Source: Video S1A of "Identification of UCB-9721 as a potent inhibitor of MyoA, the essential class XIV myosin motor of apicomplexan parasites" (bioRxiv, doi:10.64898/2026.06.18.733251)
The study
The authors screened small molecules for effects on MyoA, the class XIV myosin motor that helps drive gliding motility of Toxoplasma gondii and related apicomplexan parasites. A candidate compound from the screen, UCB-9721, is tested on the purified motor and on parasites.

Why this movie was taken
It is the vehicle-only (DMSO, no compound) control of an in vitro motility assay, paired with a second movie made with compound. There are no cells or parasites. Recombinant wild-type T. gondii MyoA (TgMyoA) is adsorbed to a glass surface and fluorescently labelled actin filaments are added; the motor itself is not visible. Bright rods and dots on the dark background are the actin filaments. Single greyscale panel, 640 x 480 pixels; 600 frames. No clock, scale bar or labels are visible in the frames supplied; frame interval and pixel size are not stated in the text available.

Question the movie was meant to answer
How do actin filaments behave on a TgMyoA-coated surface when no compound is present?

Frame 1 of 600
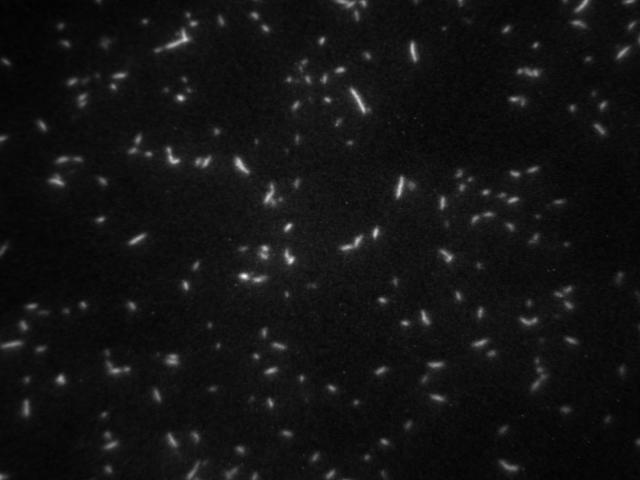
Purified TgMyoA is holding actin filaments against the glass, in a stripped-down version of the machinery that drives *Toxoplasma* gliding. In the parasite, MyoA is anchored to the inner membrane complex beneath the plasma membrane and pushes actin rearward. Because that actin is coupled to adhesins gripping the substrate, the cell moves forward. Here the motors are fixed to glass, so a working layer should move the filaments instead. Each head binds actin, swings its lever arm as it releases phosphate and ADP, then detaches when it binds ATP. MyoA is known from other work as a fast, single-headed motor that is strongly bound for only about 1% of its cycle (PMC10185354), so steady sliding needs many heads sharing a filament. Filaments should travel pointed end leading, as the heads walk toward the barbed end.

Well over a hundred filaments are scattered over the surface. Most are short rods or near-dots, probably sheared fragments, with a few longer, straight or bent ones. Many are sharply resolved along their length, consistent with lying flat on the motor layer, and they point in all directions, as expected for randomly landed actin. A single frame cannot separate sliding from rigor-like binding; the vehicle control now tests whether, and how continuously, uninhibited MyoA moves them.

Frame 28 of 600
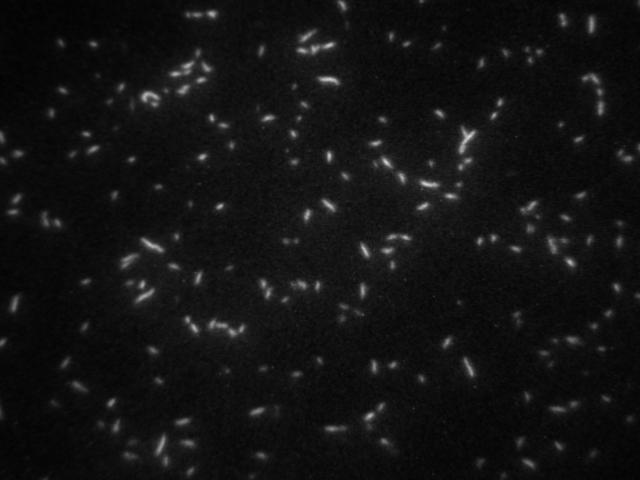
Uninhibited TgMyoA is cycling and propelling actin, which rules out a rigor-like hold. Filaments travel along their own length, and the bodies tend to follow the bends that the leading ends make. Three of the longer ones near the centre show this: one slides from near the top straight toward the centre, another heads up past it, and a third, the longest, runs obliquely across both. They touch around frames 13 to 16, then continue in different directions, so flow or stage drift cannot explain the movement and the contact does not hold them. The first covers its own length in about four frames and the longest in about seven. The one heading up drops below half its pace between frames 4 and 10, while its front swings from one side to the other.

These filaments stay resolved as they move, so enough heads probably share each one to keep it near the surface although a single head lets go readily. At upper left, a long filament slides down until about frame 15, then buckles and winds through hooks, an S and a ring up to frame 28. Its shape changes almost every frame, so it is not locked in place. Probably its leading tip swings before the next heads catch it, or is briefly obstructed while motors behind push. Filament polarity cannot be read here.

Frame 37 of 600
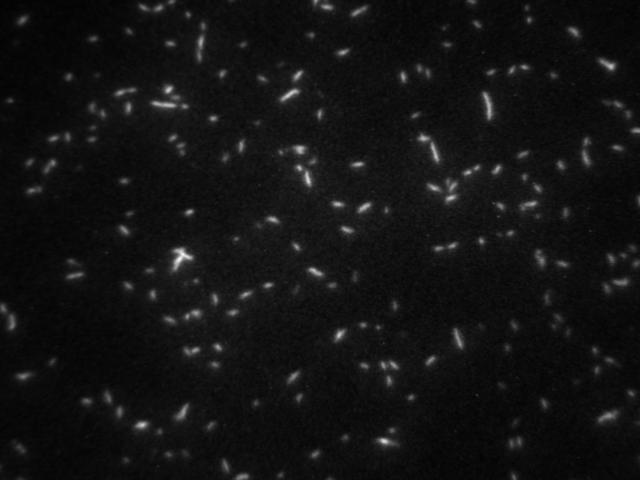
TgMyoA keeps the actin moving, and this interval shows how filaments change direction. Near the centre, one filament slides sideways, bends up at its front around frames 30 to 32, and swings through well over a right angle before straightening and moving off along the new line. The long filament that was crossing others beside it gets clear without stalling and gradually curves as it advances. The motor layer probably has no preferred direction: each leading tip fluctuates until the next head binds it, and the motors behind feed the body along that path.

The ringed filament at upper left opens into a hook by frame 31 and is straight by frame 33, then slides away, so the motors delayed it without trapping it. A second pause is different. At lower right, a nearly straight filament almost stops from frame 28 to 32, then covers about its own length by frame 37. A filament blocked at its tip should buckle as rear heads push, so this one was probably gripped farther back or short of active heads. Resolved filaments otherwise need about four to eight frames per body length, and none I could follow reverses along its axis, as expected for a one-way motor.

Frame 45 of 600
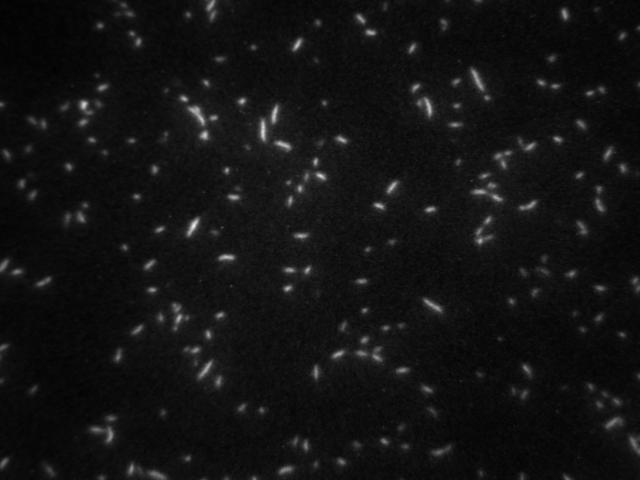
TgMyoA pulls a cluster of touching filaments apart, so those filaments were crossing and not lastingly bundled. Left of centre, the branched knot opens within about three frames into a longer filament and two shorter ones on diverging paths. The longer one moves on upward, kinks, then straightens. Separate heads probably drive each filament along its own polarity, and any contact between filaments is too weak to resist them.

Steering by the leading tip gains support at upper left, where a nearly horizontal filament arches and feeds its body round into a descending path. The longest filament, at upper right, is not turned by a touch: a short filament meets its tip at frame 41, giving the look of a hook, then slides off while the long one keeps its line.

The longest filament advances only about two-thirds as far as several medium ones, which cover roughly 60% more ground in the same time. More available heads therefore do not obviously mean faster sliding; drag from still-attached heads or sparse motors beneath it could explain the difference, but one filament cannot decide.

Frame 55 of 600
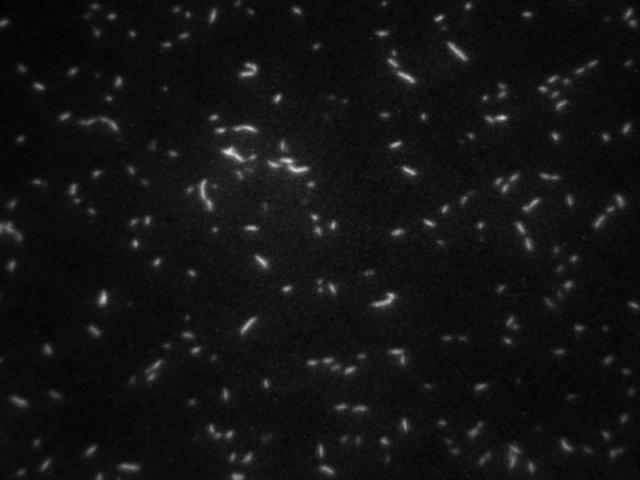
TgMyoA keeps filaments sliding independently through a crowded contact. Near the centre-left, several filaments converge and briefly form a compact, very bright clump around frames 52 and 53. By frame 55 separate filaments lie there again, so crossing filaments are still not lastingly bundled. Stacked actin accounts for the brightness. A smaller case near the top shows the same thing: two short filaments meet by frame 48, appear as one bright spot at frame 50, and are apart again by frame 51.

The longest filament shows that slow progress need not come from steering. Around frames 47 to 50 its front stays straight but nearly stops, while its rear bows as though motors behind were still pushing; overall it makes about half its later pace. It then straightens and picks up on nearly the same line. A brief grip near the front, or too few active heads there, fits this better than a turn. Even straight, it covers only about two-thirds the distance per frame of a medium filament below and left of centre, which slides steadily upward without a sharp bend. Attached-head drag or uneven motor density could explain the rest. Neither of these two stalls permanently.

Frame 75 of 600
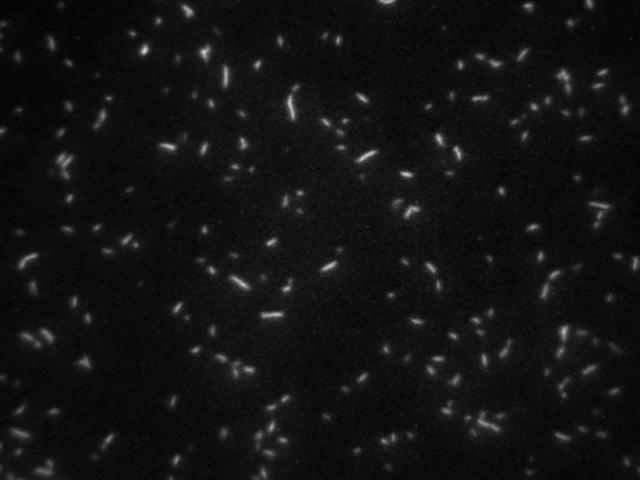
TgMyoA moves two filaments together and then sorts them by speed. Near the centre, a pair leaving the earlier crowd overlaps into one unusually bright streak around frames 58 to 62, then separates by frame 65. The shorter filament pulls ahead, covering about 40% more ground than its longer partner by frame 75. This strengthens the stacked-actin explanation for the brightness; the motors drove these filaments along similar paths without lasting bundling.

Length alone does not set speed. Before it reached the upper edge, the longest filament covered about four-fifths as much ground as a medium one sliding toward the left below centre, so its earlier slowness looks more like local motor conditions than a fixed length-dependent drag.

Another filament, below and left of centre, turns and gains little ground from about frame 57 to 70, curving into a C around frame 65, then straightens and speeds up. Probably the heads must recapture a reoriented leading tip before they can pull at full pace again.

Not everything moves: two small, dim spots below centre stay in place for the whole interval. They may be short fragments held by inactive heads, or specks that are not filaments.

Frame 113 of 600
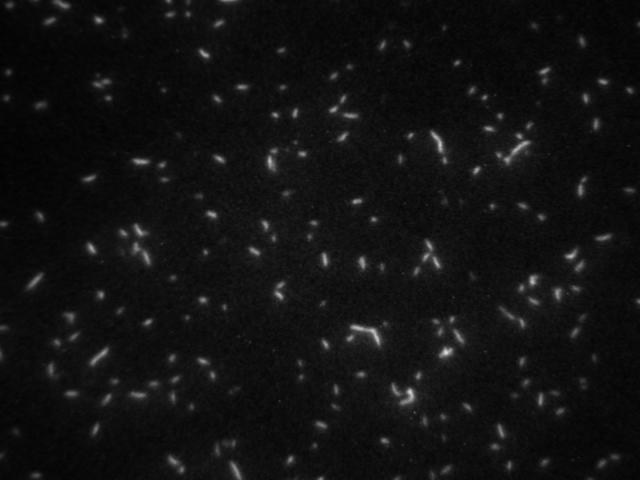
TgMyoA keeps two of the longer filaments running for the whole interval, so the motors hold actin through many body lengths and repeated turns. The long filament above centre, heading up at frame 75, hooks its front over by frame 81, then reverses its overall heading and slides down and to the right. This is leading-tip steering rather than backward stepping, because the body follows the bend. Its neighbour arches over, descends, then curves up again. Each covers roughly six of its own lengths, matching the earlier pace, so I see no sign of motor run-down.

The first filament slows while wavy around frames 94 to 100, then speeds up once straight, supporting the link between bending and lost progress. Buckling probably reflects rear heads pushing while the front is poorly gripped or briefly held.

Bright crossings in the lower right at frame 94 have dispersed by frame 113, while new contacts have formed. The sharp corner below centre could be one kinked filament or two touching. Most short fragments move too far between views to follow individually.

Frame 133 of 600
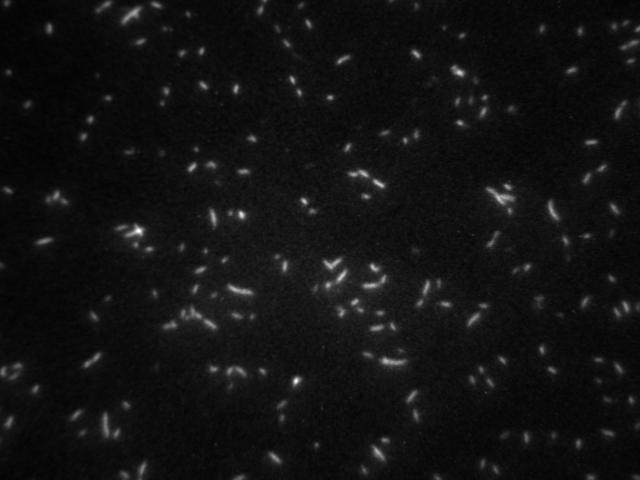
TgMyoA settles an open question by pulling apart the sharp corner below centre. By frame 116 it has separated into a longer filament that slides left and a shorter one that heads up, so these were two touching filaments, not one kinked filament.

The longer one then covers roughly one and a half times the ground of a similarly long filament at upper right, which follows its curved path down and right without an obvious stop. Equal length with unequal speed points to local motor density, or to heads that hold on and resist.

Near the centre, two short segments glide up and left in tandem, and their spacing stays the same from frame 116 onward even as they turn. Independent filaments usually drift apart here, so one filament with a dim middle is the likelier reading, though two pieces sharing a path remain possible.

Below them, a filament heading up curls its front over around frames 122 to 125, then runs down and left by frame 133, its body following the tip. Its low headway therefore comes at least partly from doubling back on itself, not only from slower sliding.

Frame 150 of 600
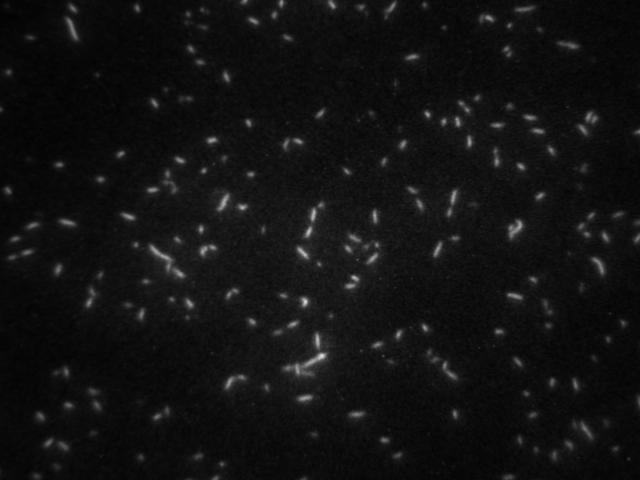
TgMyoA keeps most filaments moving, and one now shows motors working without getting the filament far. Right of centre, a filament left by a dispersing cluster hooks over at frame 143, closes into a tight ring at frame 147 and points up again by frame 150, all within about its own size. Its tip moves on every frame, at roughly the ordinary sliding pace, and the body follows it round the loop. It is therefore circling through a very tight turn, not pinned at one end. A small spot beside the loop stays put; whether it caused the turn cannot be told.

Below centre, the longer filament arches, then folds into an S and a U around frames 139 to 145, slows to about half pace, then straightens and speeds up leftward.

A tandem pair near the centre turns from leftward to downward and, apart from nearly merging around frame 136 beside a third fragment, keeps its spacing. That favours one filament with a dim middle, though two pieces sharing a path remain possible.

At upper left, a long filament slides down, swings left, then turns up, its body following. Typical speed is only about 5% below that at the start, and only about one detected object in twenty stays put for 15 frames, so the motor layer has hardly run down.

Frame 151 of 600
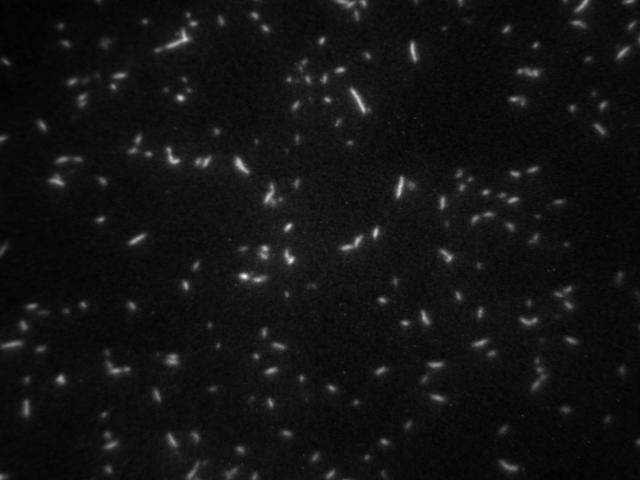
Nothing TgMyoA does could rearrange the actin this way. Every filament changes position at once between frames 150 and 151, whereas a sliding filament needs several frames to cover its own length. The arrangement at frame 151 is exactly that of frame 1, filament for filament, so the recording has restarted from its beginning. This is not a new field, a second experiment or a sudden change in the motor layer.

No filament can be followed across the break and no speed should be measured over it. The looping filament right of centre had opened and was pointing up again at the last moment seen, so where it went next is not recorded. Anything that matches the first pass from here on is a second view of the same motors and filaments, useful for checking my readings but not as independent evidence that the motility repeats or lasts.

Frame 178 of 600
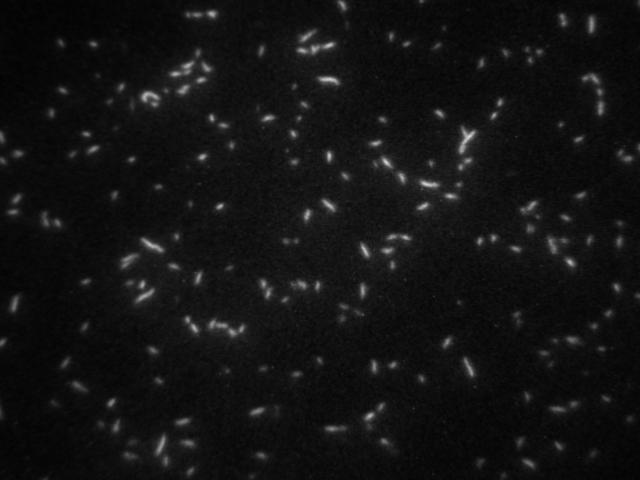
TgMyoA is seen moving the same actin again, because frames 151 to 178 replay frames 1 to 28; this adds a closer look, not a repeat. Three of the longer filaments meet above and right of centre at frame 165, briefly forming an angular chain, then part: one continues up and left, one down, and the longest to the right before curving upward. They had come from separate places, so the chain was a chance contact that the motors easily overcame. The longest loses some pace while wavy, around frames 160 to 165, and recovers once straighter.

At upper left, a longer filament slides down until about frame 165, where it meets short fragments and buckles. From then to frame 178 it winds through a hook, a ring at about frame 173, an S and another arch, with little net progress. The shape changes almost every frame and the body appears to follow the tip through the turns, so it is probably steering in tight, reversing loops. A front briefly obstructed at the start could have set this off. Most surrounding filaments keep sliding, so any obstruction is local.

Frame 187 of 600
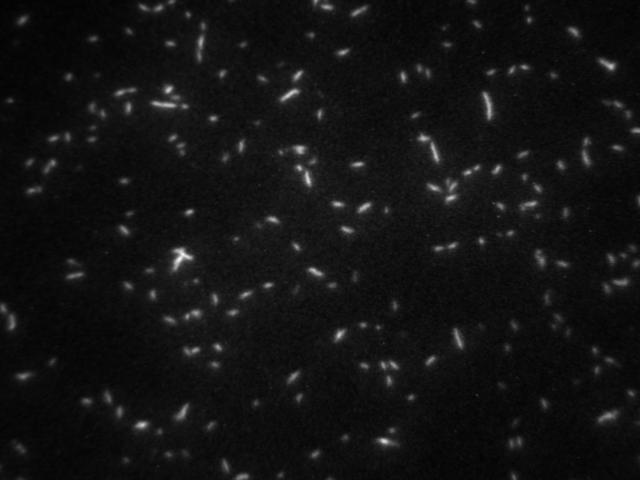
TgMyoA brings the looping filament at upper left out of its turns. It opens into a hook by frame 181, straightens by frame 183 and then edges away to the right, although close neighbours make its identity less than certain. Its delay was therefore temporary. One end appears to lead out while the rest of the body unwinds behind it, as expected for a filament steering through tight turns and not for one fixed at a point.

A second kind of pause appears at lower right. A filament that had been sliding at ordinary pace barely moves from frame 178 to 183, then slides up and left over about its own length by frame 187. A filament caught at its front should buckle as rear heads push, so staying nearly straight suggests a grip farther back, with front motors pulling it taut, or too few active heads beneath it. Bending is thus not the only cause of lost progress.

Above and right of centre, the Y resolves as the longest filament slides up and away, gradually curving. Left of centre, several filaments converge into a bright contact.

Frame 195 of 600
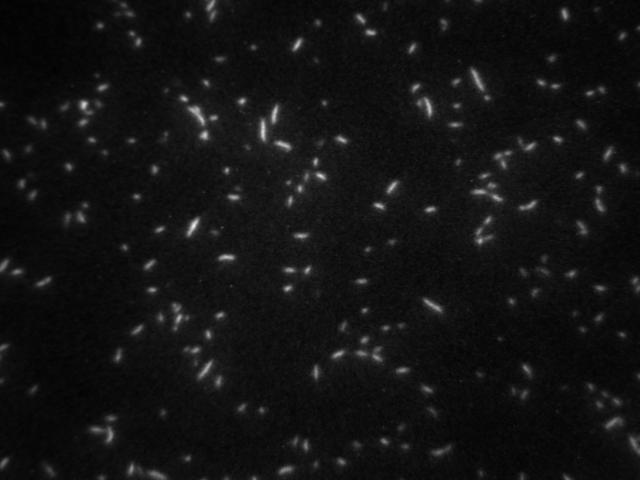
TgMyoA pulls apart the bright contact left of centre within about three frames. By frame 190 it has opened into three filaments: the longest heads up, one moves right and another down and left. Stacked actin therefore explains the brightness, and separate motors again overcome any contact. The longest gains less ground than its right-moving partner and looks hooked at its rear around frames 191 to 192, although a passing fragment could give that shape.

The filament that uncurled at upper left now arches and feeds its body round from rightward to downward, so it still steers by its leading tip and the delay left no lasting damage. The straight one that paused at lower right keeps sliding up and left for well over its own length, so that stall was temporary too.

Above and left of centre, a longer and a shorter filament slide down and left in tandem at nearly equal pace, then end up offset side by side. Here the pair is two filaments, and length makes little difference to speed.

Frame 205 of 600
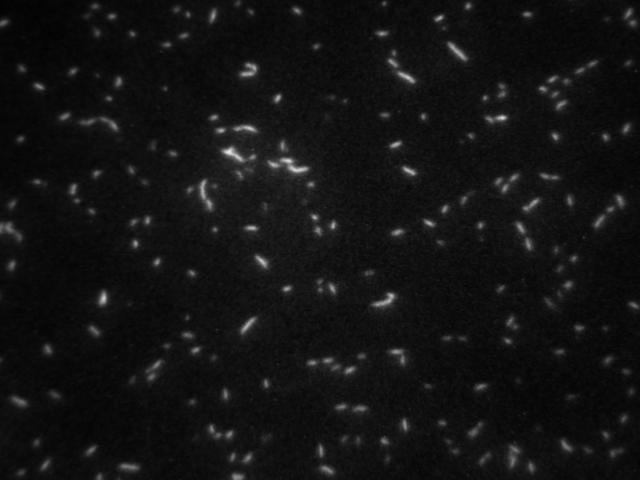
TgMyoA drives several filaments into one tight contact and pulls them apart again almost at once. Left of centre, filaments that were separate at frame 195 meet as a V by frame 197. More actin joins to make a very bright, star-shaped clump at frames 202 and 203, and by frame 205 several filaments lie separately there. A smaller case near the top again shows stacking: two short filaments meet by frame 198, appear as a bright spot at frame 200, then separate. No aggregate from solution is needed for either.

The longest filament, at upper right, creeps around frames 197 to 200 with its front straight and its rear bowed, then speeds up once straight. Overall it covers only about half the ground of a slightly shorter, straight filament at lower left, which slides steadily up and right. The front seems briefly slowed while rear motors push, so the bow is more likely a result of the slow front than its cause; local motor density or a resisting head could be responsible. These are the same events as in frames 45 to 55, so they add detail but no new evidence about how long motility lasts.

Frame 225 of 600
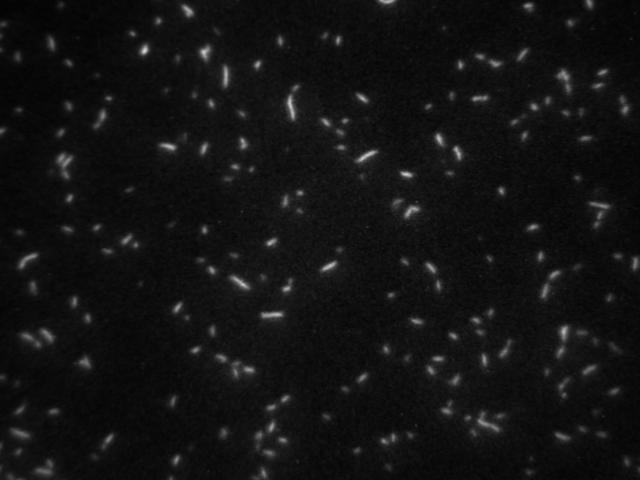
TgMyoA shows here that slow progress is not fixed to a filament. The straight filament at lower left, the faster one in my last comparison, keeps sliding up and right, then bends into a C around frame 215 and comes out heading up and left. From frame 212 to 222 it gains less than its own length, then speeds up. Over those frames a similar filament just beside it slides left, straight, for well over two lengths. Recapturing a swinging leading tip probably causes the delay.

The motors also split a bright streak near the centre into a longer and a shorter filament by frame 215. The longer barely advances while turning to frame 218, then nearly matches its partner's pace, so length again matters little.

Left of centre, a long filament leaves the dispersing clump, slides right and curves upward, its body following. A dim piece stays just ahead of its tip, either part of the same filament or a short one on the same path. Because this is the replayed stretch, it cannot show whether motility lasts any longer than the first pass did.

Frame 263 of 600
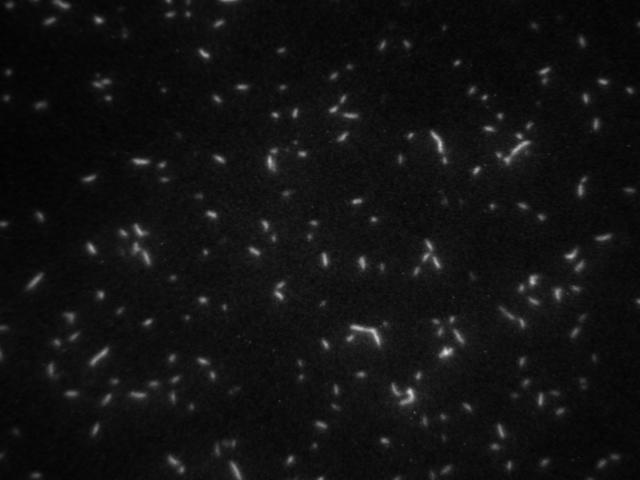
TgMyoA carries two of the longer filaments across the upper right half of the field, in a second view of frames 75 to 113. The long one that was curving upward left of centre at frame 225 arches over by frame 231, then slides right and down until frame 263, its body following the bend. A dim piece stays just ahead of its tip through much of this turning path, so it is probably part of the same filament. The filament gains least around frames 242 to 249, just before and after appearing wavy, then roughly doubles its pace. The somewhat shorter filament to its right dips and rises in a shallow wave yet advances about one length every six frames. Gentle curvature therefore seems cheap, probably because the heads keep hold of the leading tip.

Below centre, another long filament appears to slide left and up, then turn left by frame 257. The angular shape there at frame 263 is about one and a half times its length, favouring two touching filaments over one kinked filament. An X-shaped crossing at lower right at frame 244 has dispersed by frame 250, so contacts form and part here too.

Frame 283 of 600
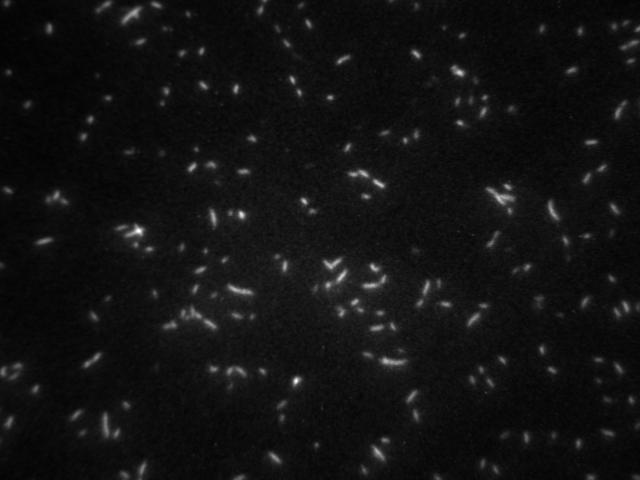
TgMyoA separates the angular shape below centre by frame 266, confirming two touching filaments. The longer one then slides steadily left and slightly up, covering about one length every four to five frames, while the shorter heads up.

A filament of similar length at upper right gains only about 60% as much ground. It is curved until about frame 273 and then straighter, yet its pace barely changes. That weakens bending as a general explanation for slowness here; local motor density or drag from attached heads seems likelier. Sharp turns still bring little net progress: below centre, a filament slides up and right, hooks over around frames 272 to 275, then runs down and out leftward. Its body follows its tip, so much of the lost ground is simply doubling back.

Above centre, two short segments leave the dispersing crossing in tandem, turning from upward to more leftward with constant spacing. This is more likely one filament with a dim middle than two filaments sharing a path. Contacts keep forming and parting, as in frames 113 to 133, which this stretch replays.

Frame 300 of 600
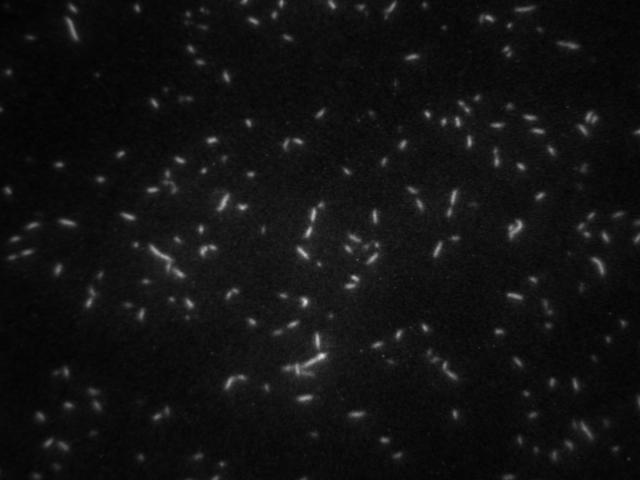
TgMyoA is repeating itself too exactly for a second experiment. The longer filament below centre slides left, crumples into an S by frame 291 and a U by 294, gains little ground, then straightens and moves on. The tandem pair near the centre nearly merges at 286, then slides down. At upper left a long filament slides down, swings left and turns up. These are the events of frames 133 to 150, in the same order and places, so this half of the recording is the first half again.

The repeat allows a second look at the ring right of centre. From frame 293 the filament's tip curls round, closes a ring at 297 and crosses upward again by 300, with the body following in turn. Motors are therefore feeding actin through a very tight loop, and nothing here requires a caught leading end. By the last frame the ring has already reopened, though its onward path is not recorded.

The motility rests on one stretch of about 150 frames, without independent repetition. Within it, sliding slows by only about 5% from start to end.

